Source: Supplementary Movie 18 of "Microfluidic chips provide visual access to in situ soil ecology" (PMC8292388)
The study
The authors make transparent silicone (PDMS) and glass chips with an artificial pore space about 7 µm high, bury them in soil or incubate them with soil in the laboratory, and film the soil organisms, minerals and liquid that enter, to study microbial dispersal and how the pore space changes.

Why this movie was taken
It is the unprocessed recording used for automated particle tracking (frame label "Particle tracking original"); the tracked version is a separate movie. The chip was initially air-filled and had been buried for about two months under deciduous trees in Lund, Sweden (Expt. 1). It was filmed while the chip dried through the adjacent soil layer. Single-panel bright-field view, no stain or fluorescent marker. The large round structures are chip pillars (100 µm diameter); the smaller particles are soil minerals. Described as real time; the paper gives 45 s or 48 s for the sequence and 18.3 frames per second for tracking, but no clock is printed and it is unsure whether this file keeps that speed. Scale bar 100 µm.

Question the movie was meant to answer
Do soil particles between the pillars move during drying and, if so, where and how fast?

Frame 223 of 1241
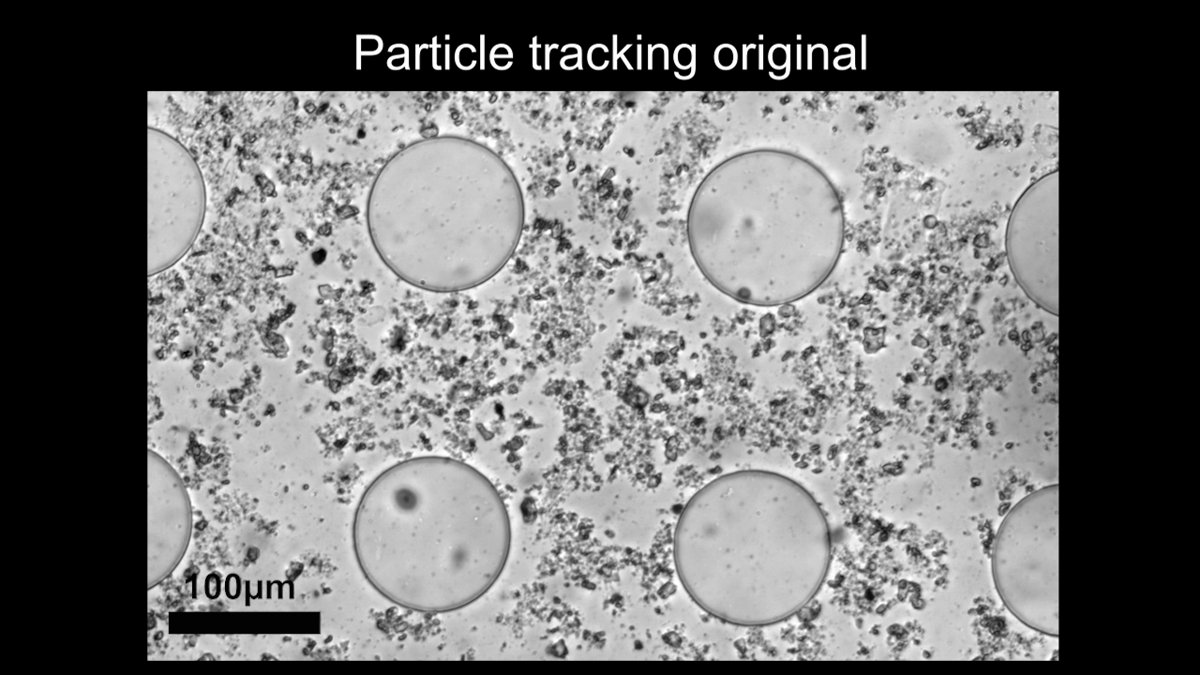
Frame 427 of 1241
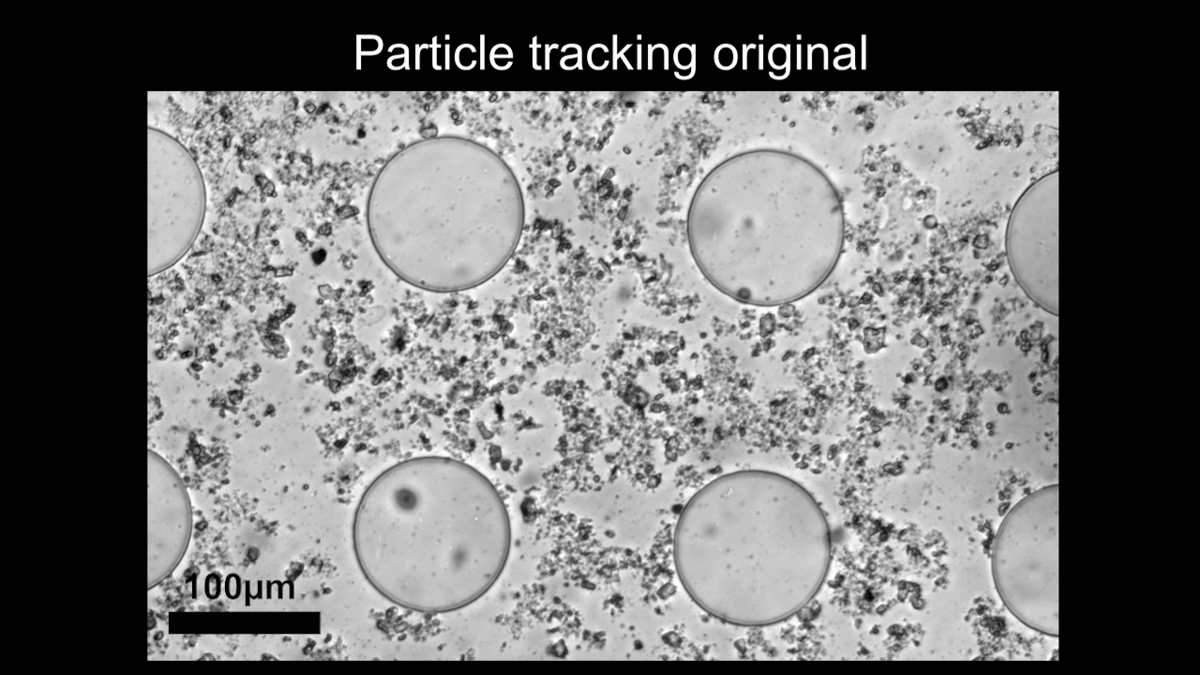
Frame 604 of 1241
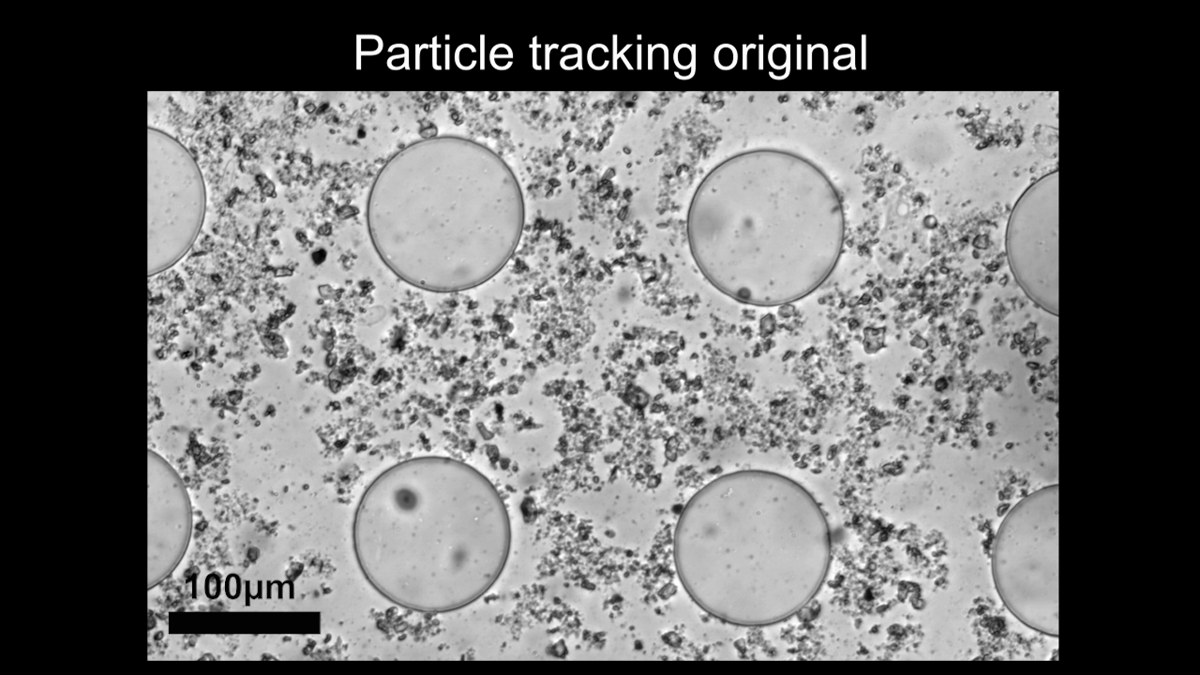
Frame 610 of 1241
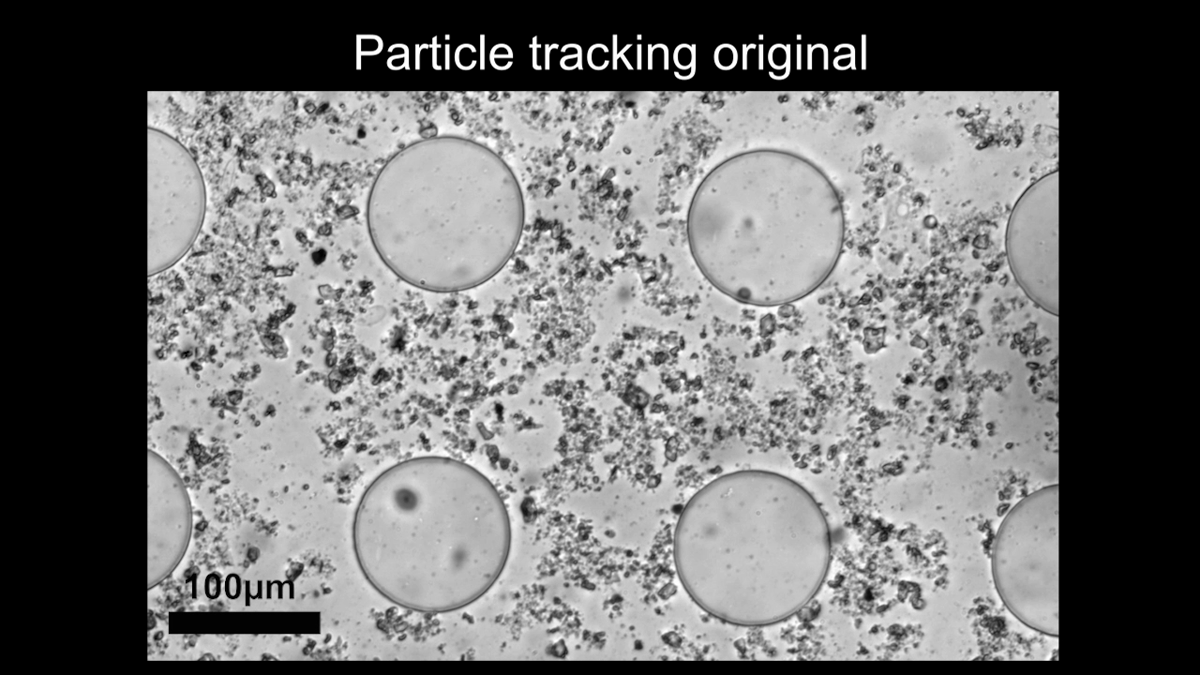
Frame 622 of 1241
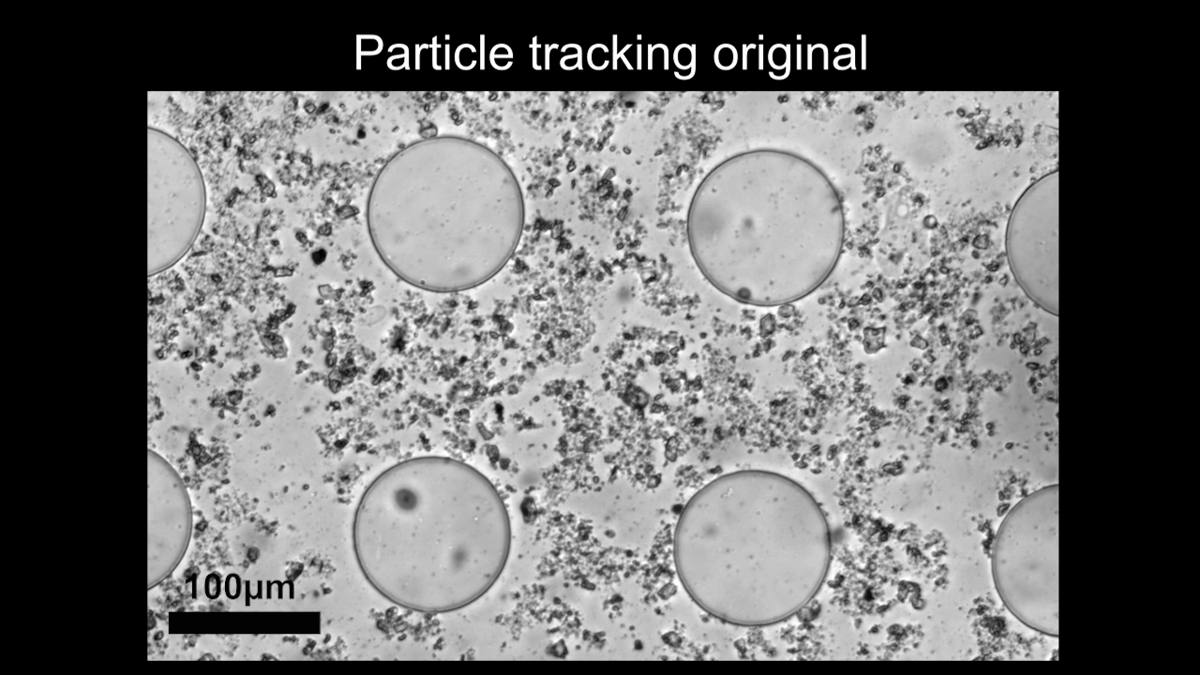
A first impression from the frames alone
A crawling cell vacates and opens a pore beside the stream that the current does not open. In the early frames the transparent body and the grain clump above it form one continuous block between the pillars. As the body moves deeper into the bed, a clear gap opens between that clump and the cell's rear, and it persists to the end. A body about 40 by 65 µm in a slit about 7 µm high could fill much of the slit height, so it may act as a moving plug whose departure changes local permeability. The notes describe grains being pushed, but not this new open space or its hydraulic effect. Elsewhere 95-97 % of grain patches stay fixed, so a cell is changing pore geometry where flow alone does not. The valve role is a guess.

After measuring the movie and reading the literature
Water takes a new route behind an amoeba
In one film, as one amoeba-like cell crawled deeper into a bed of soil grains, the space it left began to carry drifting specks, and the drift in a neighbouring lane turned round.

This rests on one cell in one film. No optical section, pressure reading or second event exists, so the seal and the cause are untested.

Between the two upper right pillars lies a clear, granular cell with vacuole-like vesicles, very probably an amoeba. With a small grain clump it forms the lower bank of a stream running right to left. Behind, beside the left pillar, is a pocket with little flow, though a slow leak along the cell's flank is present early.

The cell crawls down into the bed. Its rear leaves the clump at about frame 640-700, later than first reported, and the gap reaches about 20 µm. The clump stays fixed while the vacuole moves 26 µm, about 0.9 µm/s.

The first reader's refutation test was whether the gap carries more specks afterwards. It does. Above 2.2 px per 3 frames, 0 segments fall before frame 910 and 13 after; above 1 px, 8 and 18. They move at roughly 13-39 µm/s, far faster than the cell, and a continuous route leads along the pillar and out. This shows a new route, but a space filled by a cell would be nearly empty of specks whatever its seal.

The more telling sign is in the lane left of the clump. Specks go inward in 8 of 9 segments up to frame 913 and outward in 7 of 7 from frame 1003, while the upper stream stays steady. A second, upstream inlet explains this simply.

Several measurements limit the claim. Pillar-lane counts and speed did not rise when the gap opened, so the supply changed but a gain in permeability is not shown. That lane had already started when a grain plug slid 5-7 µm from about frame 560, so the current, possibly helped by the cell, did open a pore. Fast tracks increased across the field, and smaller new patches arose elsewhere.

The paper credits reshaped streams to water and says ciliates push open passages; it does not mention this cell. Fig. 5a pools time and seems to include the cell's granules as particles. No other movie opened offers a comparable case. What remains new is a retreating cell coinciding with rerouted drift, once. Tracer beads with confocal sections of membrane-dyed amoebae over several retreats would decide it.

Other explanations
1) The current shifted a grain plug and the cell is incidental. About 25 % as the main cause; certainly part of the story. Two tracked plug grains slid 7 and 9-11 px (about 5-7 µm) downstream from about frame 560 while a third, touching the cell, stayed put, and the pillar lane started then. This contradicts the idea that flow does not open pores here. It does not account for specks crossing space the cell had occupied or for the later left-lane reversal. Whether the cell loosened the plug is untested.
2) Water only refilling the vacated volume: about 3 %. Specks go at 13-39 µm/s against about 0.9 µm/s for the cell and leave downstream.
3) The cell is pushed by the stream: about 15 %, compatible with a plug effect. It moved before any gap formed and its vacuole kept the same rate after, but force was not measured.
4) Field-wide change in flow: about 10 %. Fast tracks rose overall and other patches opened, though the adjoining stream was steady. Those other patches were not inspected for cells.
5) Focus, drift or tracking artefact: under 2 %. Drift is at most 0.3 px and raw kymographs show the same streaks.

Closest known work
Nearest paper opened: PMC8292388 (the source). Same: protists and hyphae open passages, water reshapes streams. Left as new: a cell's retreat, not its pushing, coinciding with specks taking a new path and a lane reversing, in one event.
Not opened, search abstracts only: PMC12676721 (soil-chip ciliate suppression; communities, not flow), PMC6597062 (flow and bacterial biofilm in a pore network; no crawling cell), PMC13681361 and PMC11710767 (blood cells stalling capillaries; the same general idea of one cell plugging a vessel), PMC6890641 (preferential flow in deforming granular media; no organism). Ten title-and-abstract searches found no closer soil case; this is a limited search.

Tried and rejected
Brightest-blob vacuole tracking jumped between bright spots and was replaced by template tracking. Line gates undercounted because tracks break at the neck; box counts replaced them. The template on the grain block ahead of the cell stopped at frame 526, unlike the kymographs, and is not used. Tracker thresholds were not varied beyond the two speed cuts reported. One brightness jump in the frame differences was not examined. Only every third frame was decoded. The call allowance was used up, so no test was added at revision.

